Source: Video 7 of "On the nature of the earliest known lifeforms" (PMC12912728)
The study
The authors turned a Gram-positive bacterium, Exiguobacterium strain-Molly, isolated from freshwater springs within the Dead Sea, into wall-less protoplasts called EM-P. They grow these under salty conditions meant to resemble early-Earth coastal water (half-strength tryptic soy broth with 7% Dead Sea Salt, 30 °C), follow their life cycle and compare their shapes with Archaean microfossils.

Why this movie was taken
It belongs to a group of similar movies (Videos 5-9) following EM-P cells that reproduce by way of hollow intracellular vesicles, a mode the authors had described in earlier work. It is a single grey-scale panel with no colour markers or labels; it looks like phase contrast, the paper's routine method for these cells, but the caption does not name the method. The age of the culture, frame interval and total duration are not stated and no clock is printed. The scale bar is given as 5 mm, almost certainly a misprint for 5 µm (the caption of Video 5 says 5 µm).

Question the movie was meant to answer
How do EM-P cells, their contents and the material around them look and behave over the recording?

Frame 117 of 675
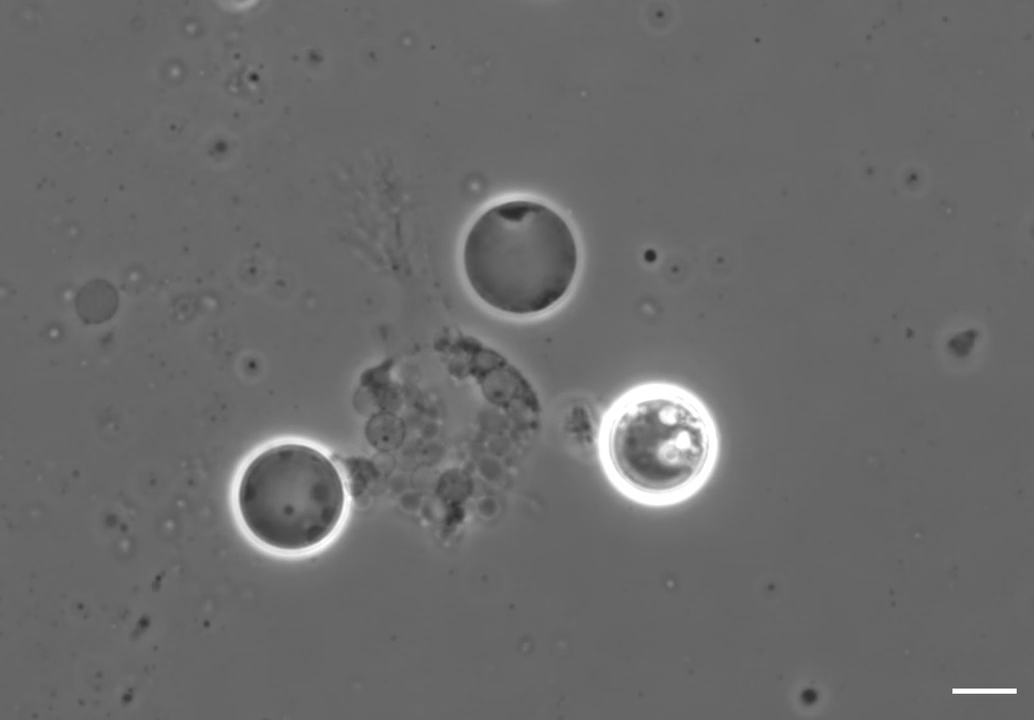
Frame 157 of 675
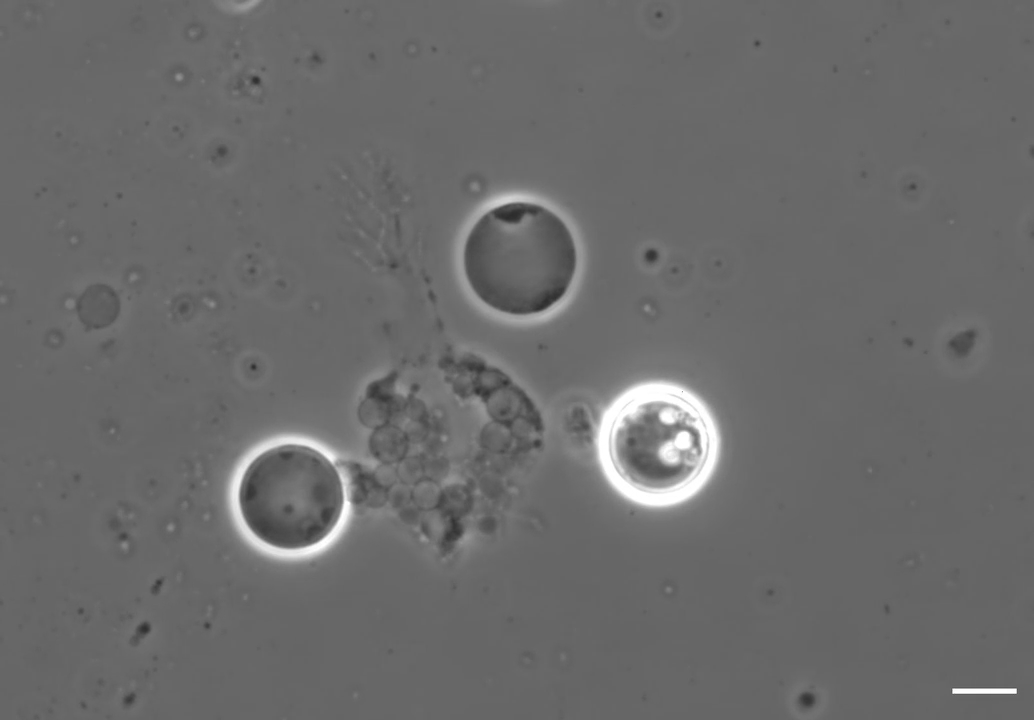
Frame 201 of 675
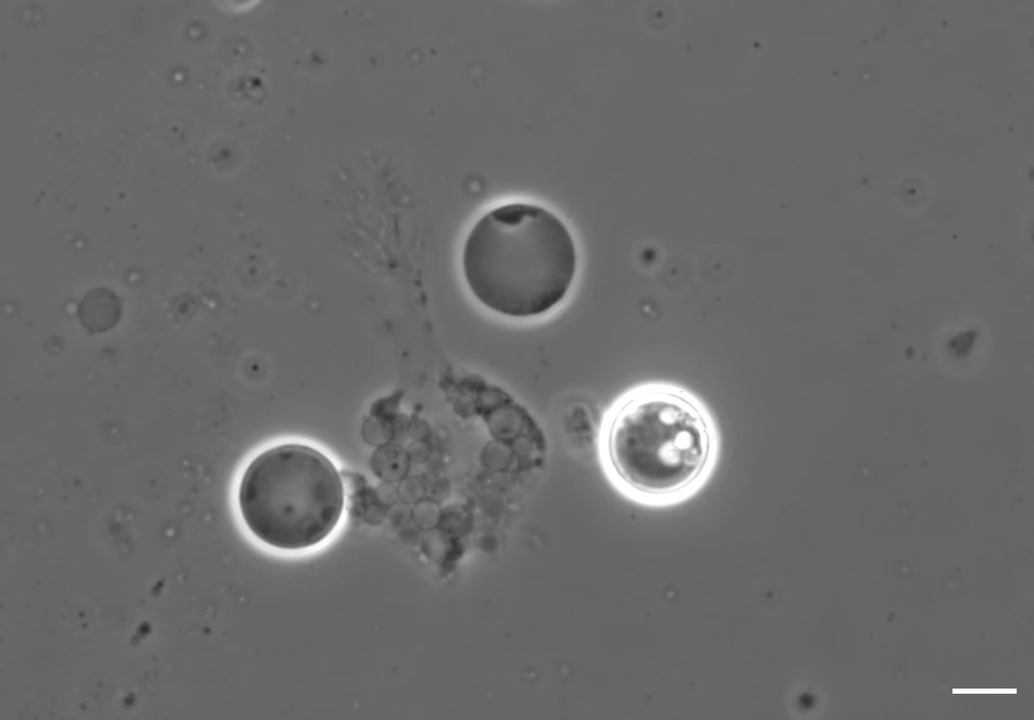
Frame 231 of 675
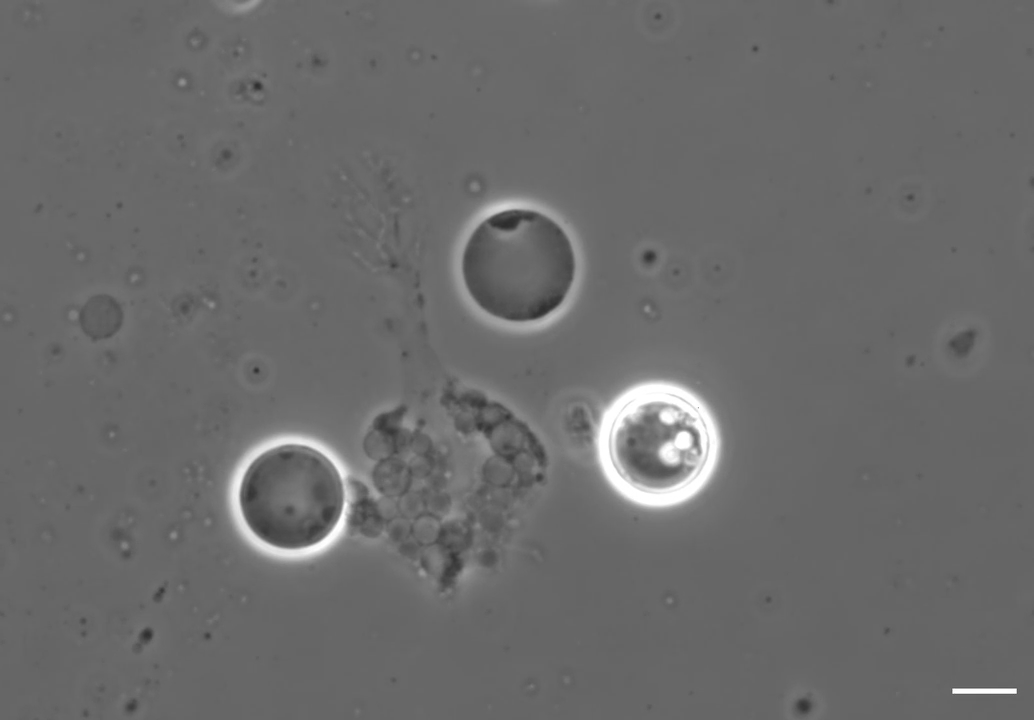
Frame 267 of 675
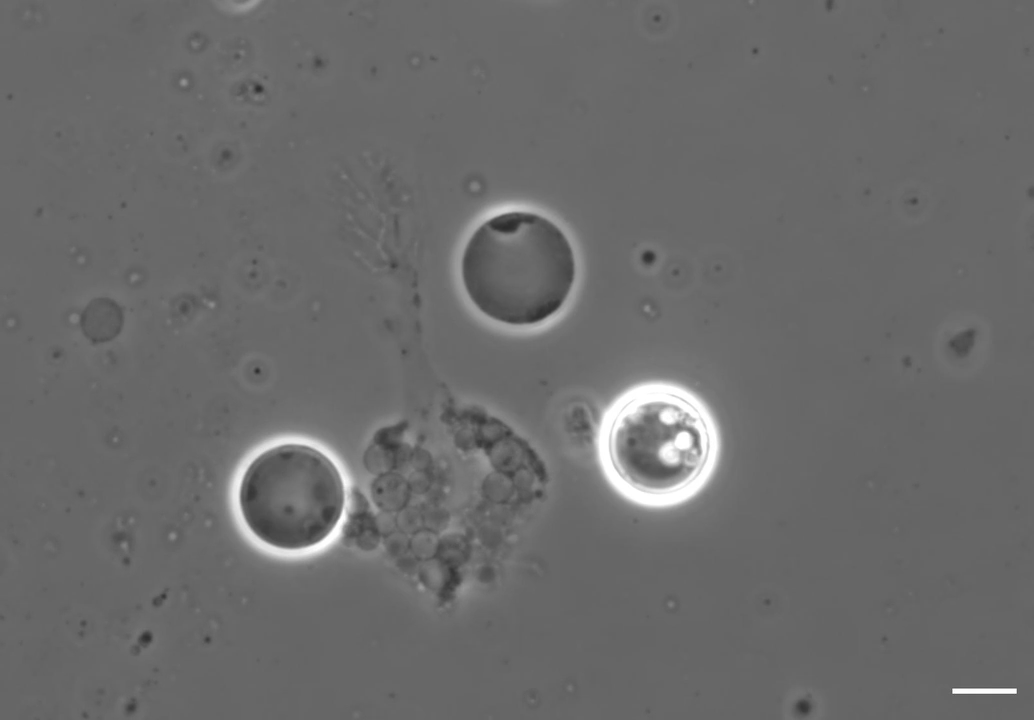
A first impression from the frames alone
The link lengthens mainly at the cluster end while its beads stay almost fixed. Seen: from about frame 311, and probably from 201, the beads on the upper part of the link hardly move relative to the glass. The link meanwhile grows to about 19 µm (nominal scale), with new, initially bead-poor length appearing next to the cluster. A thread stretched evenly would spread all its beads apart. Known from other systems: a membrane tube pulled from a lipid reservoir can lengthen without stretching the older part. Inference: the remnant may feed material into a tether, or the upper beads may be stuck to the glass so that only the free lower part stretches. A wall-less bacterial remnant spinning out a thread several times its starting length without breaking is not explained by the background. It could also offer a physical, non-programmed route to filament or bead-chain shapes like those compared with microfossils.

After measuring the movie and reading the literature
One debris thread grows at its feeding end
In one burst wall-less bacterium drifting away from fibres it left behind, the connecting thread lengthened beside the remnant, where a wide film narrowed into a strand, while the older part kept its length; a later movie of the same thread shows it shortening again, mostly in its lower part.

This report describes one thread. Membrane or DNA content, entry of new material, glass contact and force cannot be tested with these files.

A burst EM-P cell, now a raft of vesicles, moves away from a branched tuft and stays joined to it by a thread. The first reader said the thread lengthens near the raft while its beads stay put. That holds. From frame 311 to 671 the tuft-to-mouth distance grows from 161 to 243 px (x1.51). The interval from tuft base to the marker bead goes from 86 to 83 px and the next from 49 to 52; uniform stretch would give about 74. Net growth lies beyond. Beads emerge at the raft in turn and slow down. Adhered cells do not move.

Two details change the picture. The new length comes with a visible film narrowing into a strand, from 25 to 7-10 px wide at a fixed row. And the beads are not immobile: 4 of 4 shift 8-17 px sideways, and 2 of 4 slide 12-14 px towards the tuft as two strands close into one.

One test went partly against a drawing neck. The older interval stopped lengthening once narrow, but the younger grew another 38% when already 9-10 px wide. So drawing of film and plain stretching of young thread both remain possible.

Videos 5, 6 and 8 show the same remnant. In Video 6 the tuft appears behind the withdrawing raft, in another focal plane from the cells, so it is most simply a set of retraction fibres. In Video 8 the raft moves back 64-67 px while adhered cells stay still. Five of five intervals shorten, by 6-27%, but the top one least, and two marks in the upper part hardly move. This argues against glue along the whole upper link, not against anchoring near the tuft. Elastic recoil is likely, but a reversed flow is not excluded.

The paper already calls these 'long strings of membrane debris' and gives Videos 5-9 as the origin of beaded threads compared with North Pole filaments. The passages read do not track growth or mention recoil. Reservoir-fed, retractable tethers are well known. This is a new case of a known kind, seen once. The scale bars of Videos 7 and 8 disagree by about 1.5x for the same cells, so micrometre lengths are nominal.

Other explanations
1. Upper part stuck to glass, free lower part stretching: about 20%. For: b347 and b400 axially fixed (<2 px, f411-640); in Video 8 the top barely moves. Against: 4 of 4 beads move sideways 8-17 px and 2 of 4 slide 12-14 px axially; lower beads move 20-44 px in Video 8. Firm glue along the whole upper part is unlikely; point anchoring near the tuft is not excluded.
2. Older part stiffer, young part stretching, no new material: about 35%, overlapping with the main reading. For: b400-c stretches on while already narrow; Video 8 shortening is larger lower down. Against: beads emerge from the mouth one after another and a wide film visibly narrows there. Phase contrast cannot decide.
3. A substantial share of DNA: about 25%. EM-P lysis releases DNA clouds (app1-fig30); no dye on this thread.
4. Two edges of a film zipping shut as the whole story: about 20%. Explains narrowing and the upper beads' motion; not the growth of b400-c and c-mouth.
5. Drift, focus or repeated frames: <3% after f201.
Rivals 1-4 overlap, so these do not sum to 100%.

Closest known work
Nearest opened: PMC8230032 (keyword passages), neutrophil tethers. Same: above a threshold force membrane flows into a tether from a reservoir; tethers bear load, and long ones retract given time. Differs: living cell with cytoskeleton, sub-resolution tubes, known force. Left as new: one tracked example in a lysed wall-less bacterium, with growth localised beside the remnant.
PMC10963365 (opened, keyword passages), same organism: filaments from live EM-P turn into beads by an instability, and lysis leaves debris; no stretched debris thread in the passages read.
Abstracts only, not opened: PMC11900186 and PMC9950420 (retraction fibres bulging under tension, eukaryotic), PMC6334941 (tether from a vesicle reservoir), PMC4834629 (explosive bacterial lysis giving vesicles).
No tracked growth of a thread from a lysed wall-less bacterium turned up in 8 searches of titles and abstracts.

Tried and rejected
Rejected: frame repeats and drift; firm glue along the whole upper link, though not anchoring near the tuft. Dropped after re-checking: the general claim that each piece stops stretching once narrow, because b400-c does not; and 'recoil along the whole length', because the top shortens only 6% and b116 and b147 show 0-1 px net movement. Not decisive: bead jitter (0.2-0.4 px against 0.08-0.9 px for reference specks). Unusable: integrated darkness as mass, spoiled by phase halos; b400 before f281; three wandering reference-speck tracks. A gap in Video 8 is probably a very thin stretch: depth 1.1 against 10 grey levels, background sd 0.4. Video 9: static threads.

